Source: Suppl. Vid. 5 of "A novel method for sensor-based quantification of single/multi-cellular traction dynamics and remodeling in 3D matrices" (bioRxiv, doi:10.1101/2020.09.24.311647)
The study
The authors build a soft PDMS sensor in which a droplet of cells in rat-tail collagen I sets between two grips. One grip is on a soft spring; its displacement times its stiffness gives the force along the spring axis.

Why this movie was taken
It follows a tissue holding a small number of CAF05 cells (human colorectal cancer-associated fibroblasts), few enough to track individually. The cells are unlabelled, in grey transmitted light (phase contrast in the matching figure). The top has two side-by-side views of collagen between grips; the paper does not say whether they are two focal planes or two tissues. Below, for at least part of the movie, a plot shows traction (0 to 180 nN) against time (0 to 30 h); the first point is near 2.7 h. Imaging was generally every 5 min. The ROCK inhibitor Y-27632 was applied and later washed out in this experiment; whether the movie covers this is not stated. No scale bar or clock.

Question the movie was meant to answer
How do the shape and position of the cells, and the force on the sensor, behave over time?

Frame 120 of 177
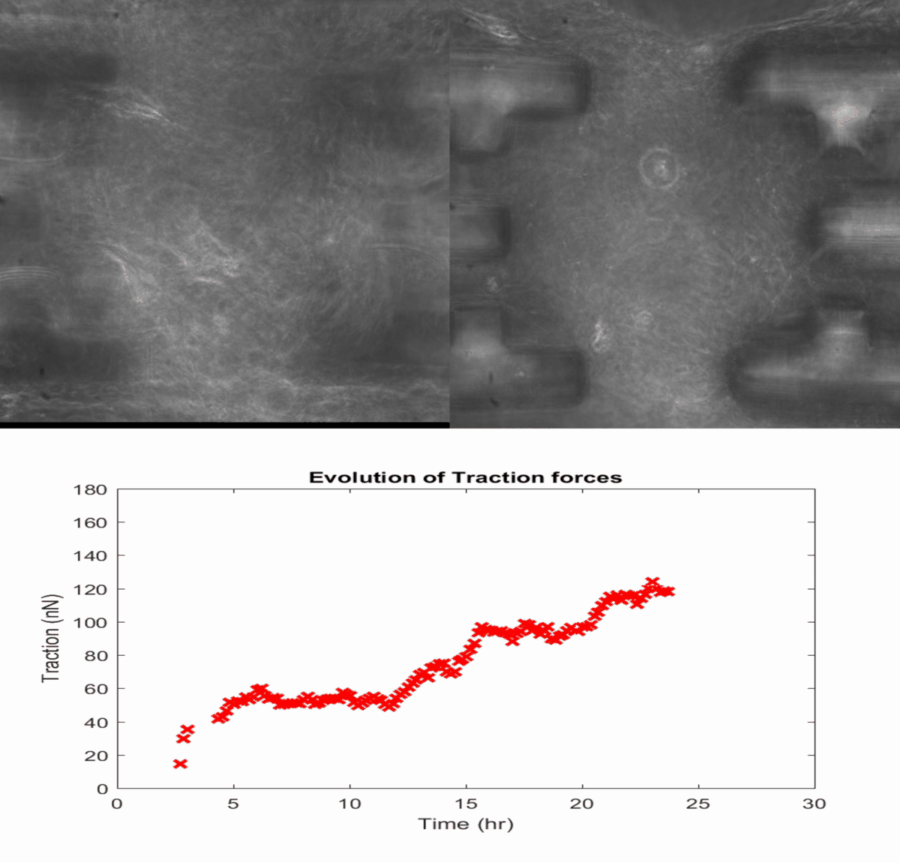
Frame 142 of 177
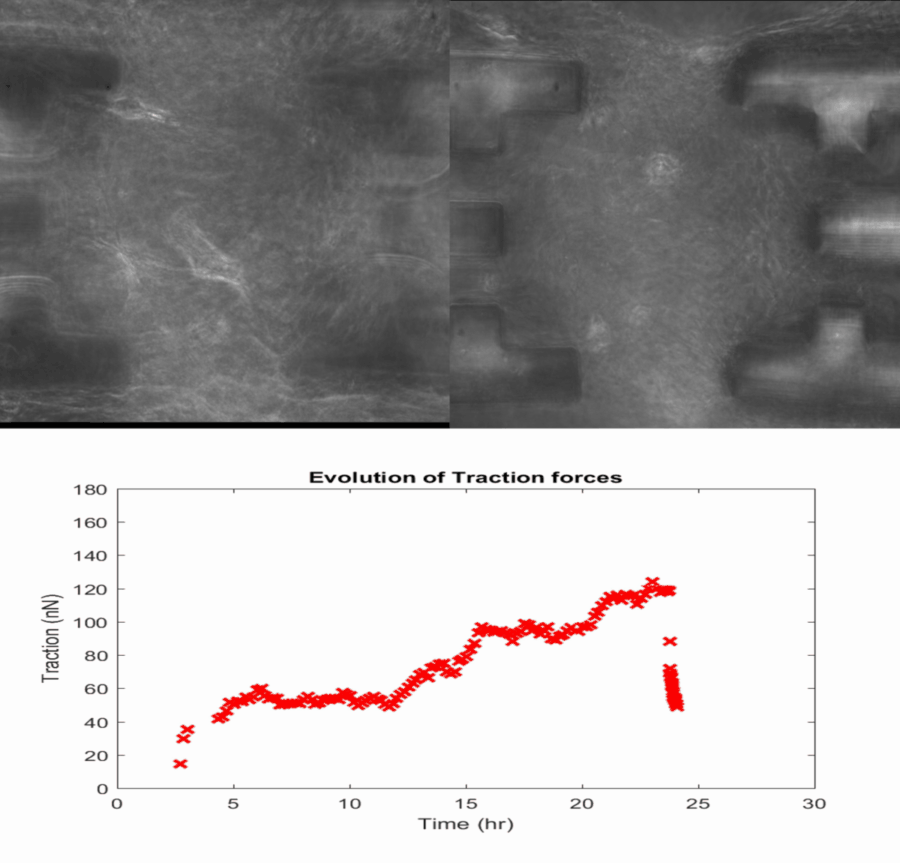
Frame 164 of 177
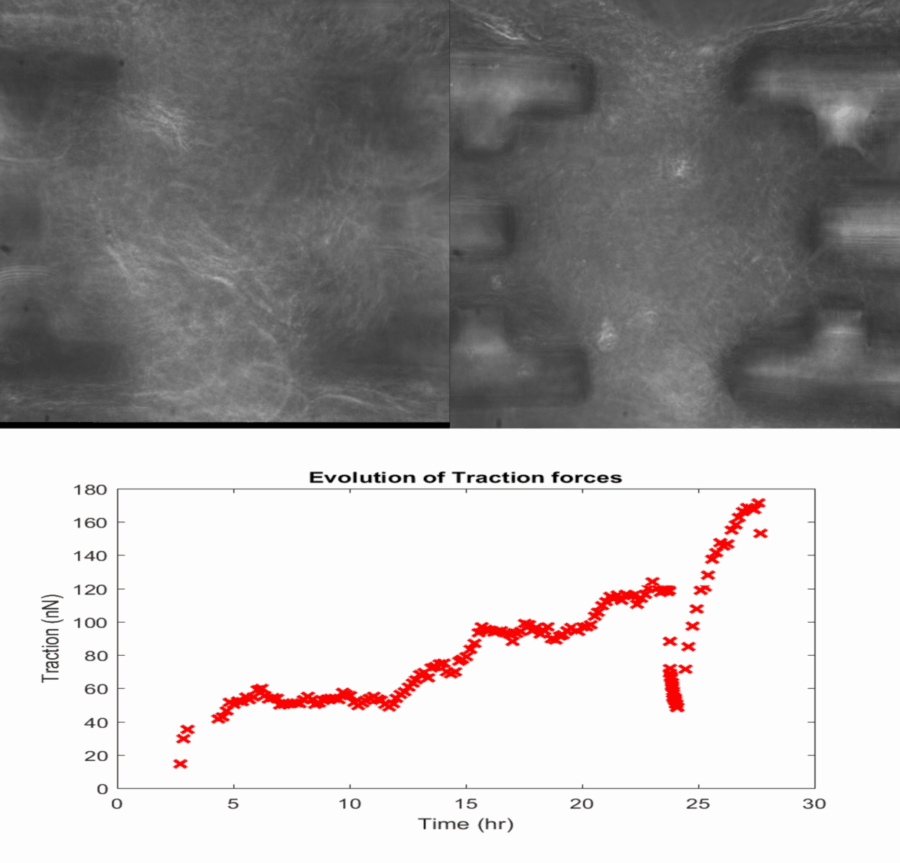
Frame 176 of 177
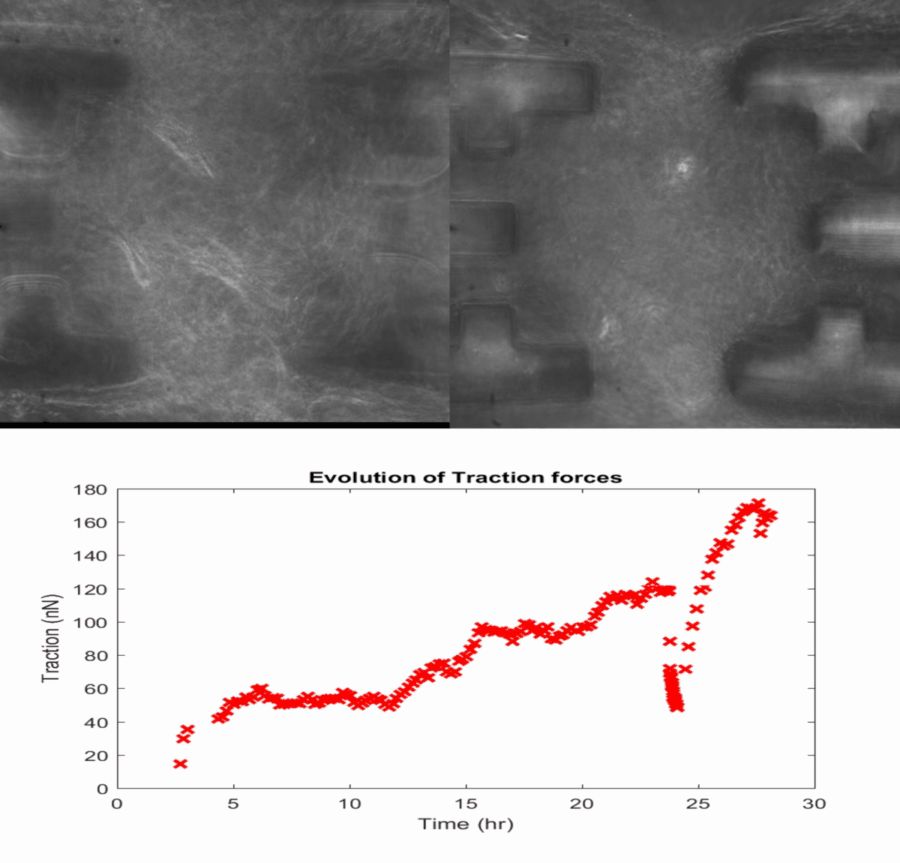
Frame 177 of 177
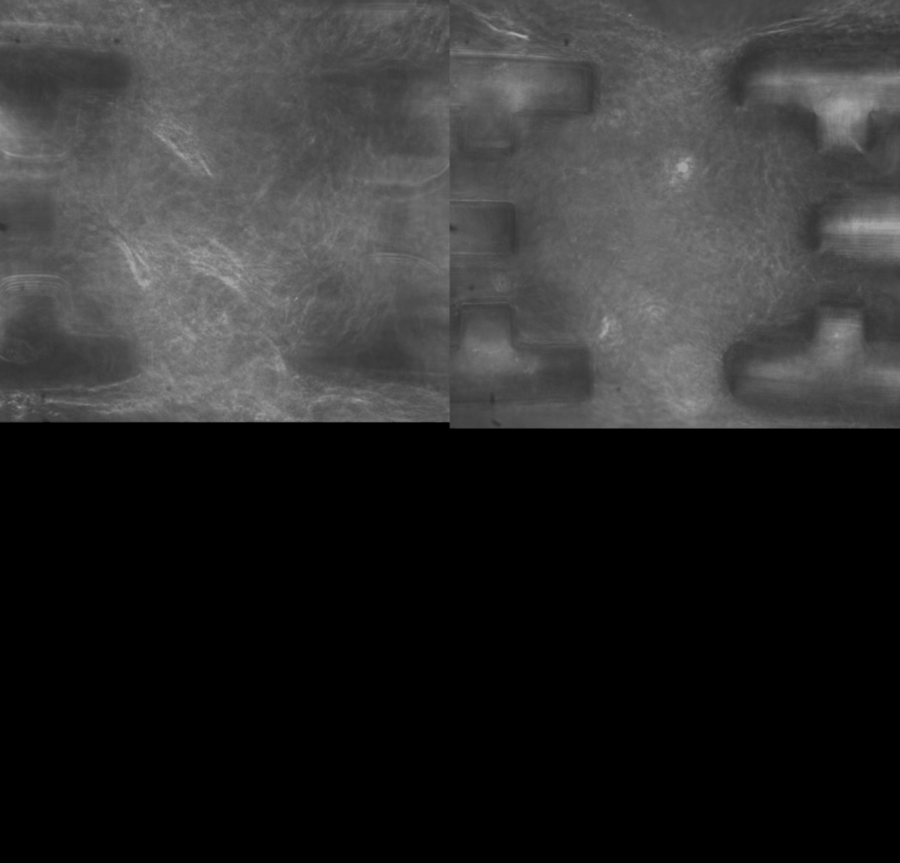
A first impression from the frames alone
Three separate fibroblasts end up on one shared oblique diagonal while axial force is at its highest. Seen: before the force loss the three cells point in different directions. The central cell has a near-axial point, the upper cell is a shallow spindle, and the strand-like cell is steep and branched. After the rebound all three are elongated and slope the same way, from the moving grip's side down toward the free margin, and they keep this in the last two frames. The upper cell visibly turns from near-axial to steeper between about frames 156 and 176. One would naively expect the highest axial force with axial cells. Inference: renewed contraction may have reorganised the collagen along a diagonal line of principal tension, and the cells followed or made it. If so, the one-axis spring underreports the tissue's real tension. Refocusing near frame 172 sharpens the outlines but should not rotate them.

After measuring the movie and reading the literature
One fibroblast turns diagonal after drug washout
After a contraction-blocking drug is washed out, one of three measured fibroblasts in a collagen force sensor clearly replaces its sideways arm with one at about 40 degrees, but the other two already sloped the same way during the drug and no matching diagonal was found in the collagen nearby, so this is probably ordinary turning by one cell.

First, the limits. The cause cannot be tested here: there is one washout, no untreated partner, no z-stack and no collagen imaging. The firm result is one turning cell out of three measured (the paper marks four).

That turn is real. After washout the upper fibroblast, near-axial, becomes star-shaped, loses its rightward arm and grows another down and to the right. It goes from 9 degrees in drug to 34 by frames 165-171, before the refocus at frame 172.

The shared diagonal is weaker. At the end the three cells slope the same way, but at 41, 60 and 29 degrees; outline PCA gives 40, 62 and 40. All three angles step up by 7-10 degrees at the refocus, so focus may supply part of them. Two of the three were oblique in the drug images (28 and 54 degrees), before renewed contraction. Whether the end is more ordered than before the drug depends on the measure: tensor order is 0.91 before and 0.90 at the end, PCA about 0.25 and 0.94. PCA puts most of that gain before washout (0.89 in drug). PCA also has the central cell dipping and returning after washout, which the tensor does not show.

The diagonal is not tied to high force. In frames 58-70, at 56-76 nN and without drug, the upper cell was already at 39 degrees and the strand at 38. One single CAF in Suppl. Vid. 3 is oblique as well.

No diagonal was found in the collagen. A cell-free box stays within 5 degrees of the axis, and tracked shortening is nearly isotropic. Its direction in the cluster changed from +13 to -32 degrees between intervals, and other boxes were too incoherent to read, so fine fibril bundles are not excluded.

Anyone reading this movie should know that the images lag the plotted force by eight frames (r = 0.997 at that lag). Corrected, the cell turns as force climbs from about 138 to 172 nN, so the first reader was right that force is high. Several cells load the spring, and the authors' model shows that a 45-degree cell still does, so no reorganised tissue is needed.

The nearest known result is arm extension and retraction by fibroblasts in collagen under force recording (PMC2764386). What remains new is this one turn after washout. Fig 5B shows the end state, unremarked, under a '24 hrs' label that does not fit the movie's clock. Repeated washouts beside untreated, time-matched CAFs would settle it: equal turning rates would mean chance.

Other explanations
1. Collagen reorganised along a diagonal of principal tension: about 12%. For: shared sign at the end, and a strand running from the central cell to the lower right. Against: no rotation in the cell-free box; shortening roughly isotropic (3.7% axial, 2.7% transverse), with the left cluster's greater shortening at -28 degrees (154-171) and -32 (163-171), opposite to the cells. But the same region gave +13 degrees for 155-163, so the direction is not stable. Tracking was whole-pixel, cells were unmasked, and refocus alone gives about 1.6-2.5% apparent shrinkage. Not excluded at fibril scale.
2. Contact guidance along tracks left at frames 58-70, when the upper and strand cells were both near 38 degrees: about 10%. No persisting track was found; not tested with collagen imaging.
3. Focus or projection: about 8% as the main cause. For: all three angles step up 7-10 degrees at 172. Against: upper-cell arm replacement happens before it. It may well explain part of the final angles.
4. Washout itself triggers the turn: untested. It is compatible with the best account, being a cause and not a different event.
5. Underreporting by the one-axis spring: expected by design (Fig 3D). The movie does not show that it increased.

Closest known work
Nearest opened: PMC2764386 (passages). Same: fibroblasts in 3D collagen extend and retract protrusions while force is recorded simultaneously. Differs: ocular fibroblasts, bulk gels, and no washout or shared diagonal in the passages read. What is left as new is one CAF changing direction during force overshoot after ROCK inhibitor washout.
PMC11743931 (passages): model of one cell aligning to collagen fibrils through mechanosensitive adhesions; possible mechanism for contact guidance; not washout.
PMC7374753 (not opened, abstract opening only): force-bearing perpendicular lateral protrusions in contracting fibroblasts.
PMC4766498 (not opened, abstract opening only): acute Y-27632 pulses cause edge protrusion and retraction; supports a possible trigger, at edge scale.
Searches on washout with realignment returned no direct match in the titles and openings shown.

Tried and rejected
Grip tracking by phase correlation failed on a library argument, replaced by template matching. First reading of the force plot caught the axis edge and was discarded.
Whole-window texture between the cells swung to 45 degrees, but the upper cell had entered that box; a smaller cell-free box showed no swing. Other background boxes do vary: upper-left reads -3 at 165-171 and -79 at 172-177, lower 16, 3, 7, 12, mid-right -53 to -75, all at coherence 0.20 or less. They show no common diagonal but are too weak to prove its absence.
PCA and tensor disagree for branched cells (central -53 against 18 at 122-129; strand 80 against 26 at 91-110), so no ordering claim rests on one of them.
Frames 129-131 and 171-172 were not used as strain evidence, because refocus or stage shift alone gave about 2% apparent shrinkage. The still interval 145-151 gave about zero.
With three cells and a pattern picked after viewing, no chance test was claimed.

